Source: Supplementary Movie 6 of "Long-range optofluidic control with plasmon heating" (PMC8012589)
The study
The authors coat one glass wall of a sealed flow cell with gold nanorods, heat a small spot on it with a 780 nm pump laser, and use digital holographic microscopy to map the temperature and follow objects in the fluid.

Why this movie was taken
Most of the work uses 1 µm polystyrene beads as tracers; here they are replaced by human HEK293 cells in Eagle's minimum essential medium. The chamber is about 100 µm deep and mounted parallel to gravity, so gravity acts within the image plane (presumably towards the bottom of the frame; not stated). There are three side-by-side greyscale panels, each with a title printed by the authors. The red-yellow overlay is presumably the measured temperature rise around the heated spot. "dT" gives the temperature increase in K: 00 in all panels in the first frame; 48, 48 and 70 (left to right) in the last. No fluorescent marker is mentioned. The printed clock runs from 00:00.0 to 00:49.0 (read as min:s), about 0.5 s per frame. Scale bars 10 µm.

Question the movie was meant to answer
How do cells move in the chamber without and with local heating, and does this differ between the three panels?

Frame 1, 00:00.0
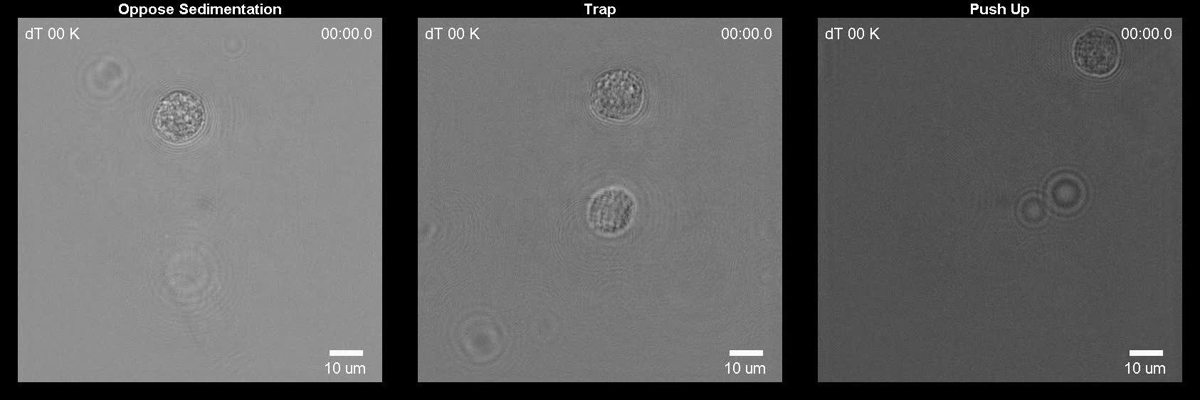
The system is a suspension of HEK293 cells, a human embryonic kidney line that normally grows spread on a surface. Once detached, such cells lose their adhesive footholds, and tension in the actomyosin cortex beneath the membrane rounds them up. That is the state here: the sharply imaged cells are near-spherical, about 14 to 16 µm across, with no clear protrusions or blebs. Their grainy interiors come from nucleus, organelles and vesicles refracting light differently from the cytosol, since nothing is labelled.

These cells cannot swim, and crawling would need a grip on the wall, so any fast movement should be passive. Being slightly denser than medium, cells of this size typically sediment at several micrometres per second. The experiment asks whether local heating can counter that fall, probably through buoyant, rising fluid that drags cells along, with thermophoresis or flow along the heated wall as other possible contributors.

Now heating is off (dT 00 K in all panels), and each panel holds one in-focus cell, near the top in the third. The striped, bright-rimmed disc below the "Trap" cell and the large faint ring below the "Oppose Sedimentation" cell are contrast-inverted imprints left by subtracting a time-averaged background, not cells. Other faint ringed objects lie at other depths, and may be cells or debris. Sedimentation is expected, but a single frame cannot show it, nor does rounded shape prove viability.

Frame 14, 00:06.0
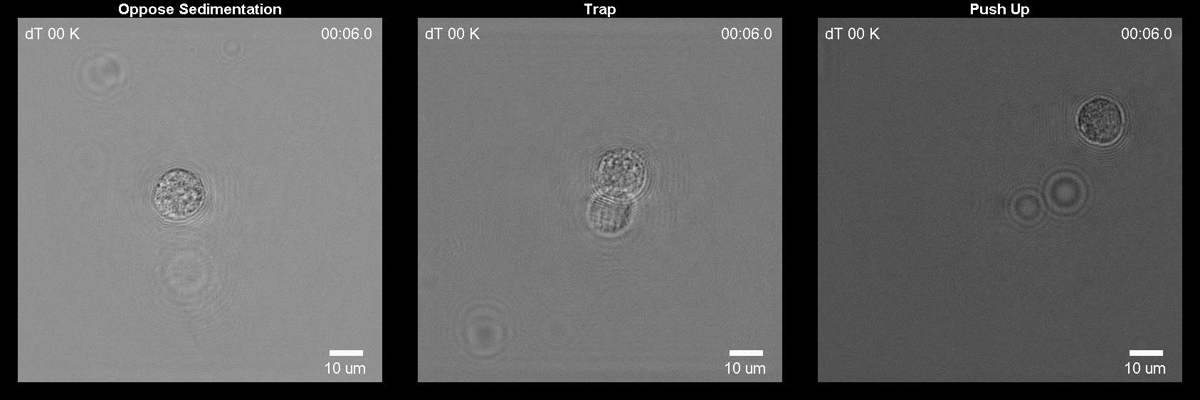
With the heater off, the HEK293 cells sink, which confirms sedimentation and supplies the baseline that heating must counter. One cell in each panel descends steadily, by about 21 to 24 µm in just over 6 s, or roughly 3.2 to 3.7 µm/s. Steady speed is what weight balanced by viscous drag should give. By Stokes' law, a 15 µm sphere falling this fast would be only about 3% denser than medium, plausible for a protein-rich cell; drag from nearby walls would make the true excess somewhat larger.

The "Trap" cell is alone in its path: the disc it begins to overlap is a fixed imprint of background subtraction, so the overlap is neither contact between cells nor evidence of one stuck to the wall. The real ringed objects move much less than the cells; they may be attached, or too small or too close to the medium's density to settle fast.

The sinking cells remain round, with no blebs or clear protrusions, as expected for passive settling. Their internal texture shifts, perhaps through slow rotation, though refocusing could contribute.

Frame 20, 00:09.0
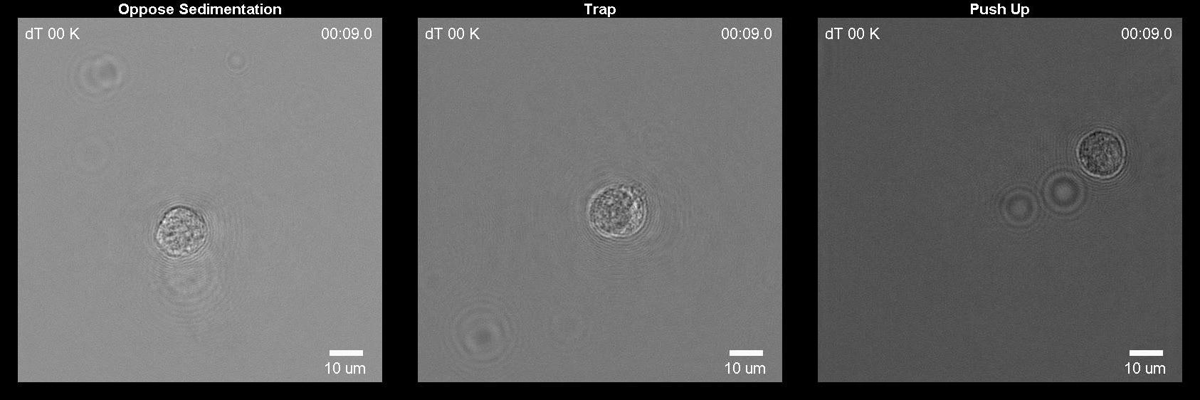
Heating is still off, and the suspended HEK293 cells keep sinking under their own weight at 3.3 to 3.8 µm/s, each dropping roughly 10 to 11 µm in 3 s. They do not slow down, so weight and drag remain close to balance and the medium is not visibly carrying them.

In "Trap", the cell now almost coincides with the fixed imprint in the background, but nothing biological happens there: this is not contact, fusion or engulfment. The cell passes over the imprint without stalling, swerving or flattening, exactly as a cell alone in the fluid should, and it falls at the same speed as its counterparts in the other panels. It is therefore still freely suspended when it reaches this level.

Attachment does not hold for all the ringed objects: a small one high in "Oppose Sedimentation" falls about 3 to 4 µm, and one in "Push Up" drifts about 2 µm sideways. Slower settling would fit a smaller or less dense particle; the sideways drift may reflect weak residual flow.

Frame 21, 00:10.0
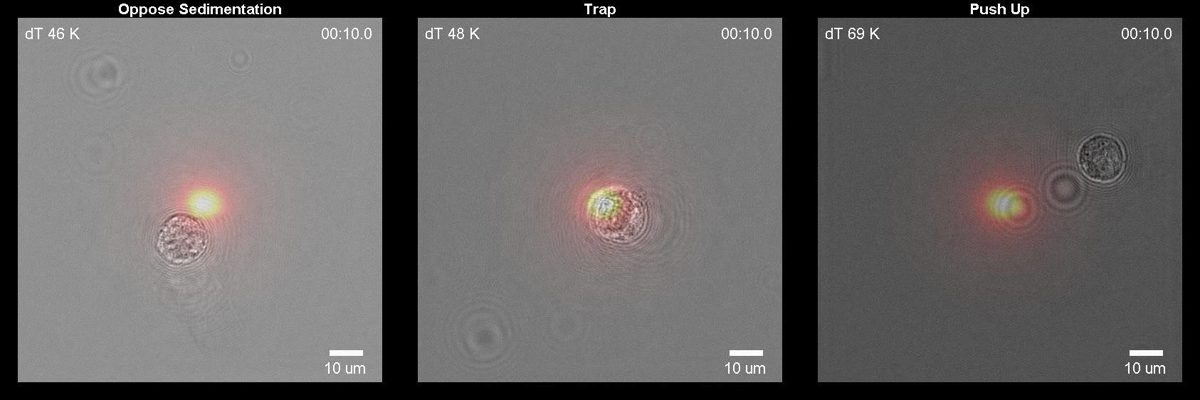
Heating has just started: the gold nanorods on the wall turn laser light into heat, raising the temperature by 46, 48 and 69 K at its peak. The HEK293 cells have not yet reversed. Over this step of about 0.5 s they still sink by roughly 2.3 µm in "Oppose Sedimentation", 1.7 µm in "Trap" and 1.4 µm in "Push Up", close to their unheated rate of 1.6 to 1.9 µm per step, so no braking can be claimed yet. Heat should spread through water over these distances within about 0.1 s, so any lift on the cells should show soon.

In "Trap" the hot spot falls on the upper flank of the single cell, about 6 µm from its centre; in "Oppose Sedimentation" it lies just above the cell, about 12 µm away, and in "Push Up" about 30 µm away, below and to the side of the cell. Cell temperature also depends on depth, so the peak value is not what the cells necessarily experience. Such peaks could denature proteins within a heated cell, but no blebbing or rupture is visible.

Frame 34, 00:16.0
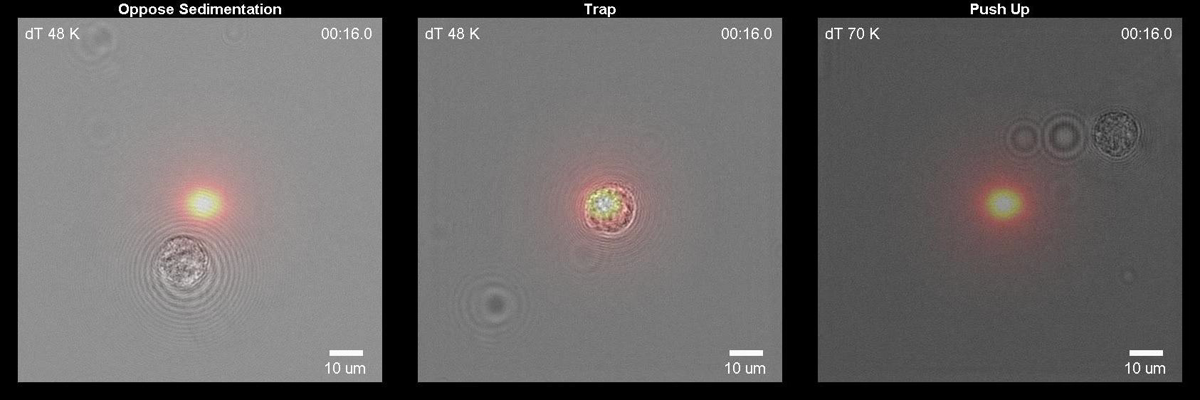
Heat-driven flow now counteracts the HEK293 cells' weight, with a different outcome in each panel, and it took hold within about a second of switch-on. In "Oppose Sedimentation" the cell still sinks, but steadily at about 0.9 µm/s rather than 3.7, so upward drag cancels most of its weight. In "Trap", the cell that had been sinking freely stops almost at once, then moves about 3 µm up and sideways over roughly 5 s, until its centre lies about 3 µm from the hot spot. In "Push Up" the cell reverses, climbing about 7 µm while drifting 4 µm outward.

Buoyant convection is the likely driver. In "Push Up" ringed objects nearer the heat rise faster, by about 15 and 20 µm, and one in each of the other panels rises 9 to 10 µm, so those are not attached. The sideways pull in "Trap" may be inflow feeding the plume, or thermo-osmotic flow along the wall, which is known to draw suspended objects toward a heated gold surface (PMC8813924).

The cells stay round without visible blebs, though early heat injury could be invisible here.

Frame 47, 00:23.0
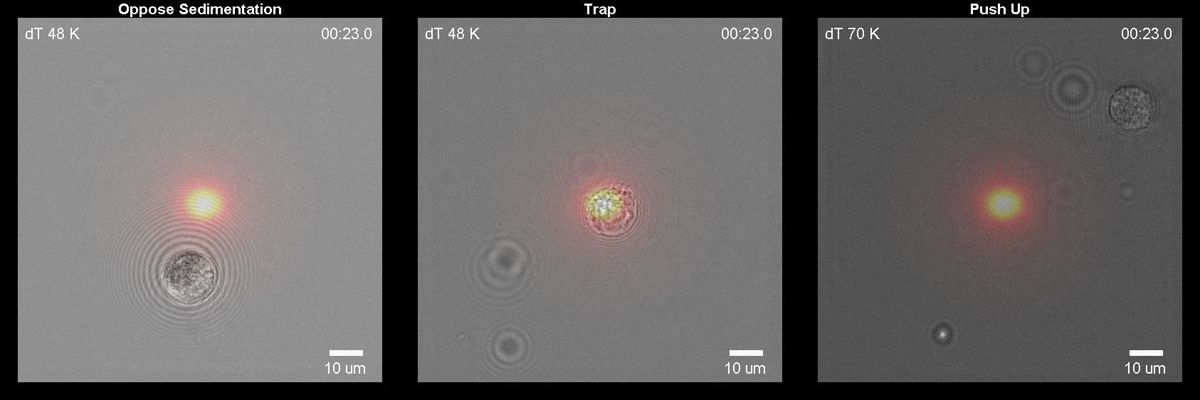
Convection now runs steadily and sets a different balance with each HEK293 cell's weight. In "Push Up" the cell climbs about 8 µm in just over 6 s (1.2 µm/s) while drifting 4 µm outward. If it still settles at about 3.3 µm/s through the fluid, the local upflow is roughly 4 to 5 µm/s. A small particle at similar sideways distance rises about 25 µm (3.9 µm/s), so the earlier link between faster rise and nearness to heat was incomplete: size, density and depth probably matter too.

In "Oppose Sedimentation" the cell sinks only about 3 to 5 µm, or 0.5 to 0.8 µm/s, and shifts about 2 µm toward the line beneath the heat, consistent with inflow feeding the plume. Its rings strengthen as it moves out of focus, so a further slowing cannot be established. Particles rising from below in the other panels support this broad circulation.

In "Trap" the cell holds at the hot spot, so the forces on it balance there, unless it has adhered to the wall since arriving. No clear blebbing or rupture appears, though its outline is hard to read through the overlay.

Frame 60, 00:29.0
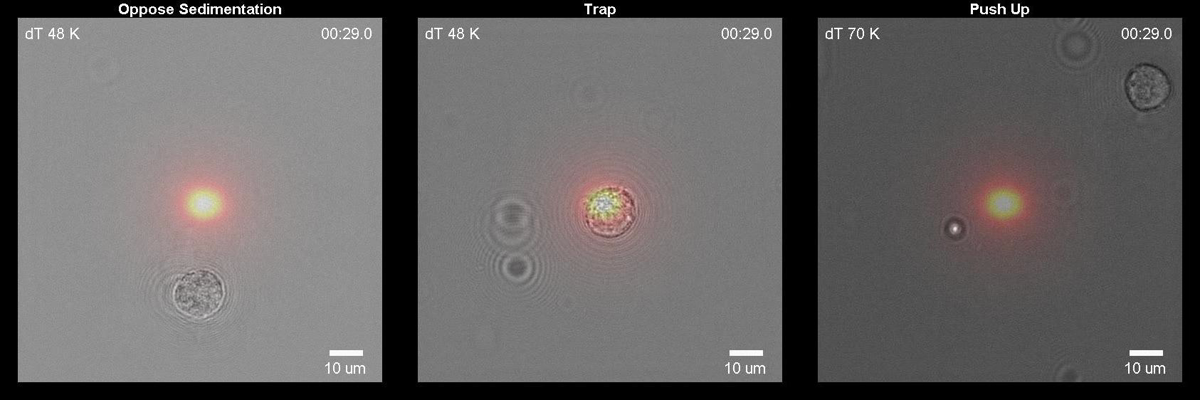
The circulation now shows more clearly as a plume: particles below the heat are drawn inward as they rise, while those above it spread outward. In "Push Up" a small particle climbs about 33 µm in 6 s, edging 4 µm toward the heat. The HEK293 cell, higher up, rises only about 6 µm while drifting 5 µm outward, so its weight still cancels most of the lift.

In "Trap" two ringed objects rise about 13 and 24 µm, the lower one speeding up as it approaches the height of the heat. The cell there stays within about 1 µm of its position despite this upflow, consistent with balanced forces or adhesion since its arrival. Its outline remains round without evident blebs, but heat-damaged cells can keep their shape.

In "Oppose Sedimentation" the cell sinks about 4 to 6 µm, moving 2 to 3 µm toward the plume axis. At roughly 0.6 to 0.9 µm/s it is falling much as it did soon after heating began, so lift has neither brought it to a standstill nor clearly weakened as it moves farther below the heat.

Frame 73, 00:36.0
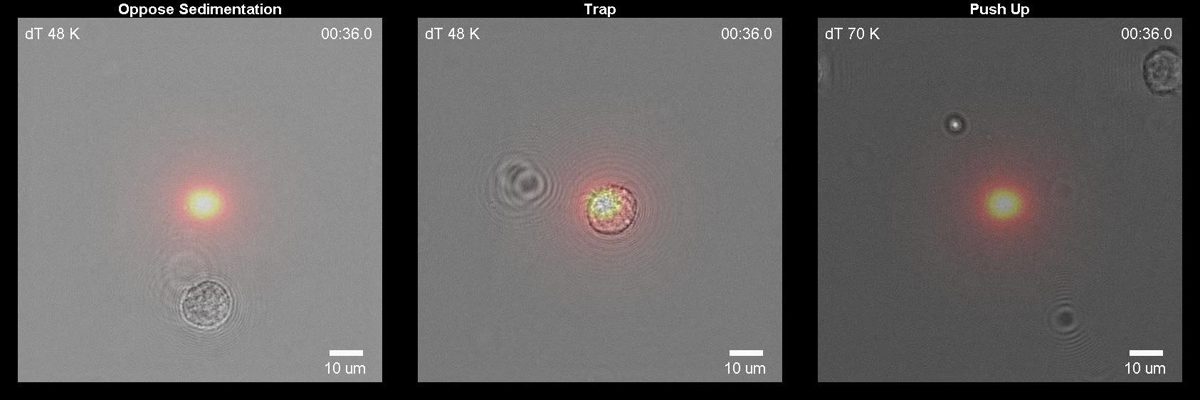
Buoyant convection persists, and each HEK293 cell keeps its own balance of lift and weight. In "Oppose Sedimentation" the cell sinks about 3 to 4 µm in just over 6 s, or 0.5 to 0.6 µm/s, still several times slower than unheated and not faster although it lies farther below the heat. Its 2 µm sideways drift has brought it beneath the plume axis, where upflow is probably stronger. The faint ring that now emerges above it is not a rising object: it is the fixed background imprint, uncovered as the cell moves on, so it says nothing about flow here.

In "Trap" the cell stays within about 1 µm while neighbouring objects rise about 13 and 25 µm, the faster drifting inward. Balanced forces and wall adhesion both remain possible, and a round outline does not establish viability.

In "Push Up" the cell climbs 5 µm and moves 5 to 6 µm outward, reaching the edge of view. A small particle rises 32 µm, passing 15 µm beside the heat almost straight, so there is no strong net inward pull at its depth.

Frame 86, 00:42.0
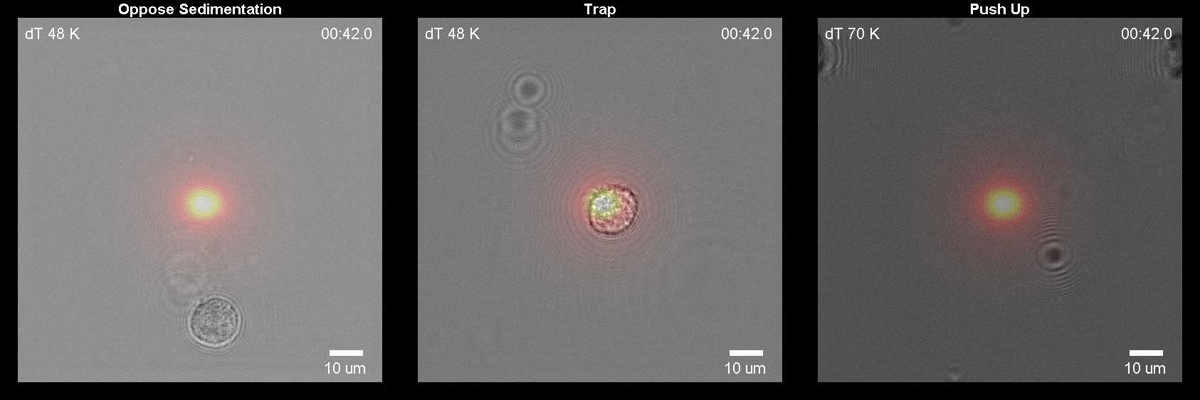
Convection continues, but the HEK293 cells' sideways motion now looks less like simple flow into and out of the plume. In "Oppose Sedimentation" the cell sinks about 5 µm in 6 s (0.7 to 0.9 µm/s), still well below its unheated speed, and drifts about 2 µm farther, now past the plume axis. Inflow alone should not carry it across, so my earlier attribution is weakened. It barely drifted before heating, so a steady background flow alone is not a ready explanation; an off-centre circulation at its depth is possible.

In "Push Up" the cell climbs only 3 to 4 µm while moving 5 to 6 µm outward and partly leaving view, which fits weaker lift high in the circulation. The shape that appears at the opposite edge, at the same height, is the departing cell's own image wrapped around by the hologram reconstruction, so it gives no evidence of background drift. A small particle below the heat rises about 19 µm and moves 3 µm inward, consistent with local inflow.

In "Trap" two overlapping objects rise about 28 and 16 µm and separate, so they were not attached to each other. The cell beside them stays put; balanced forces and adhesion remain unresolved, with no clear blebbing.

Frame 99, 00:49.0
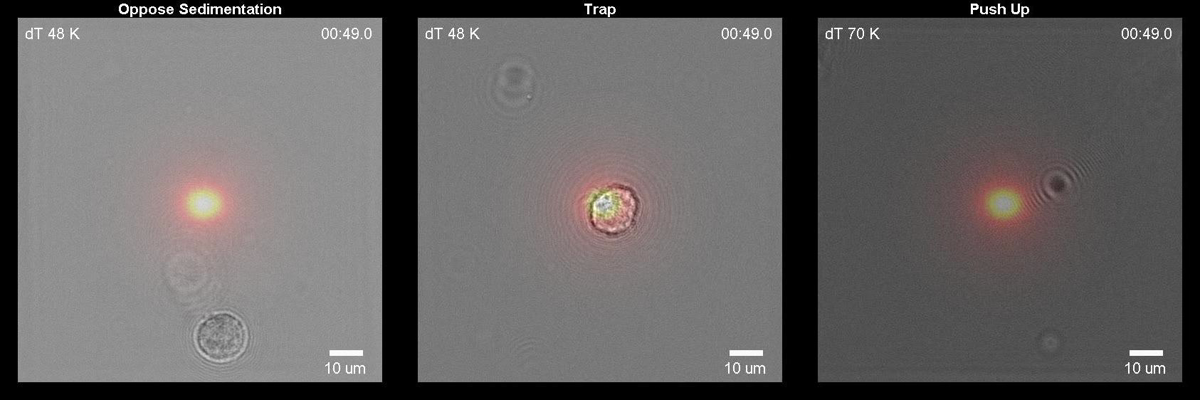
Weight still slightly outweighs lift on the HEK293 cell in "Oppose Sedimentation": it sinks about 4 to 5 µm in just over 6 s (0.7 µm/s), against 3.7 µm/s unheated. It drifts another 2 µm away from the plume axis, so inflow alone cannot explain its sideways motion.

In "Push Up" the cell leaves view sideways, and its wrapped-around image at the opposite edge fades with it. Its outward path fits flow that diverges above the heat, but one cell cannot rule out background drift. A small particle rises about 21 µm, veering 1 to 2 µm outward near the height of the heat, and another enters from below.

The "Trap" cell stays within about 1 µm while an object rises 13 µm. Its rim looks darker and slightly more irregular. Early heat damage is possible, but the "Push Up" cell, far from the heat, showed a similar dark, uneven rim from about 00:26, so a change in focus is at least as likely.

Heating therefore slowed, held or lifted the cells. Because it has stayed on, adhesion of the held cell and viability remain untested.

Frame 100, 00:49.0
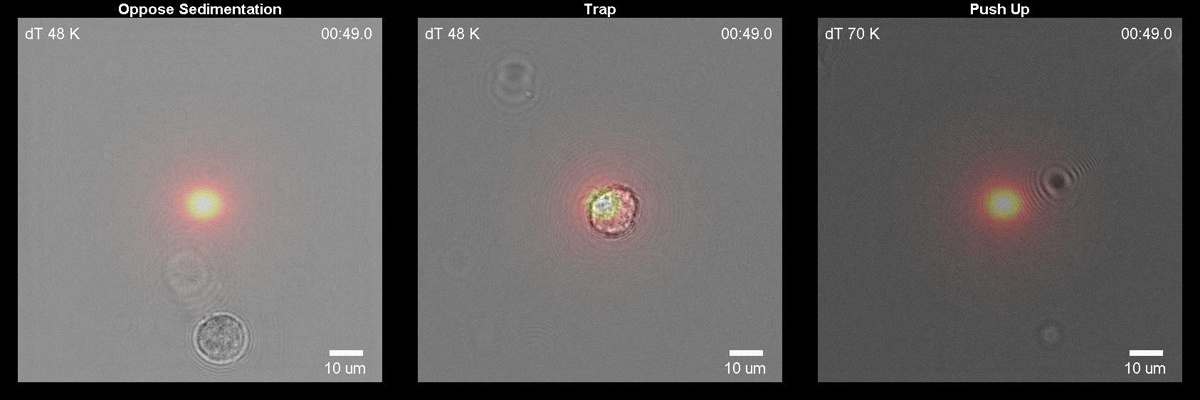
The system has not visibly changed beyond a brief continuation of the same flow. The clock still reads 00:49.0, so only a fraction of a second has probably passed. Heating is unchanged, and buoyant convection still carries the small particles in "Push Up": the one below the heat rises about 2 µm, while the one beside it rises about 1 µm. Different sizes, densities or depths could explain this difference.

The HEK293 cell in "Oppose Sedimentation" moves too little over this step to measure reliably, as its recent slow sinking predicts. The "Trap" cell stays at the heat, and its irregular outline does not progress, so heat damage gains no support.

The "Trap" cell sank freely until heating began and has been held ever since, so the hold began with the heat. Whether flow alone still holds it, or it has meanwhile stuck to the wall, would show only if the heating were switched off.

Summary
Rounded HEK293 cells in suspension move passively: slightly denser than medium, they sink until weight balances drag. From 00:00 to about 00:09, unheated, the one cell in each panel fell steadily at 3.2 to 3.8 µm/s. A second, stationary outline in "Trap" is a contrast-inverted imprint of background subtraction, not an attached cell.

When the gold-coated wall began heating, by 00:10, this balance changed within about a second. Small particles below the heat rose, indicating upward flow, most likely buoyant convection. With a 48 K peak above it, the "Oppose Sedimentation" cell kept sinking, but at only about 0.8 µm/s until 00:49. With 70 K below and to its side, the "Push Up" cell reversed, climbing about 1 µm/s and drifting outward until it left view after 00:42. In "Trap", the freely sinking cell stopped, shifted about 3 µm toward the hot spot by 00:16 and stayed within about 1 µm for the remaining 33 s.

Cells kept a rounded shape. The "Trap" rim became darker and slightly irregular by 00:49. Heating never stopped, so recovery was not tested.

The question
Largely answered. Without heating, cells sink similarly in all panels (00:00.0 to 00:09.0). With heating, one cell sinks four to five times more slowly (00:10.0 to 00:49.0), one is stopped and held at the heat (00:10.0 to 00:49.0), and one rises (00:10.0 to 00:42.0). Slowing, stopping and lifting all start with the heat. What maintains the hold is less clear, because the cell may have stuck to the wall after arriving. The panels differ in peak temperature and in heat placement, with one run each, so the cause of their differences cannot be separated. Particle motion supports convection, but thermo-osmotic and thermophoretic contributions remain possible.

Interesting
First, the "Trap" cell's rim looks darker and more irregular at 00:42 and 00:49 than at 00:23. This could mean protein aggregation, cortical damage or early blebbing, but confidence is low: the "Push Up" cell shows a similar rim far from the heat (00:26 to 00:36), which points to focus. Test it with propidium iodide, annexin V and refocused holograms, against an unheated cell.

Second, the "Trap" cell moves sideways as well as up, from about 6 to about 3 µm from the spot centre, then stops. Upflow alone would not centre it; plume inflow or thermo-osmotic flow along the wall could, and adhesion could then fix it. The motion is certain, the cause is not. Reconstruct depth, then move the spot or switch it off: a free cell should follow or sink, an adhered one should stay.

Third, the "Oppose Sedimentation" cell drifts about 12 µm sideways during heating, crossing beneath the heat, although it barely drifted before. The drift is certain, but its cause is not: depth-dependent circulation, residual flow or wall interaction could contribute. Track cell and beads in three dimensions before, during and after heating, comparing cells with density-matched beads.

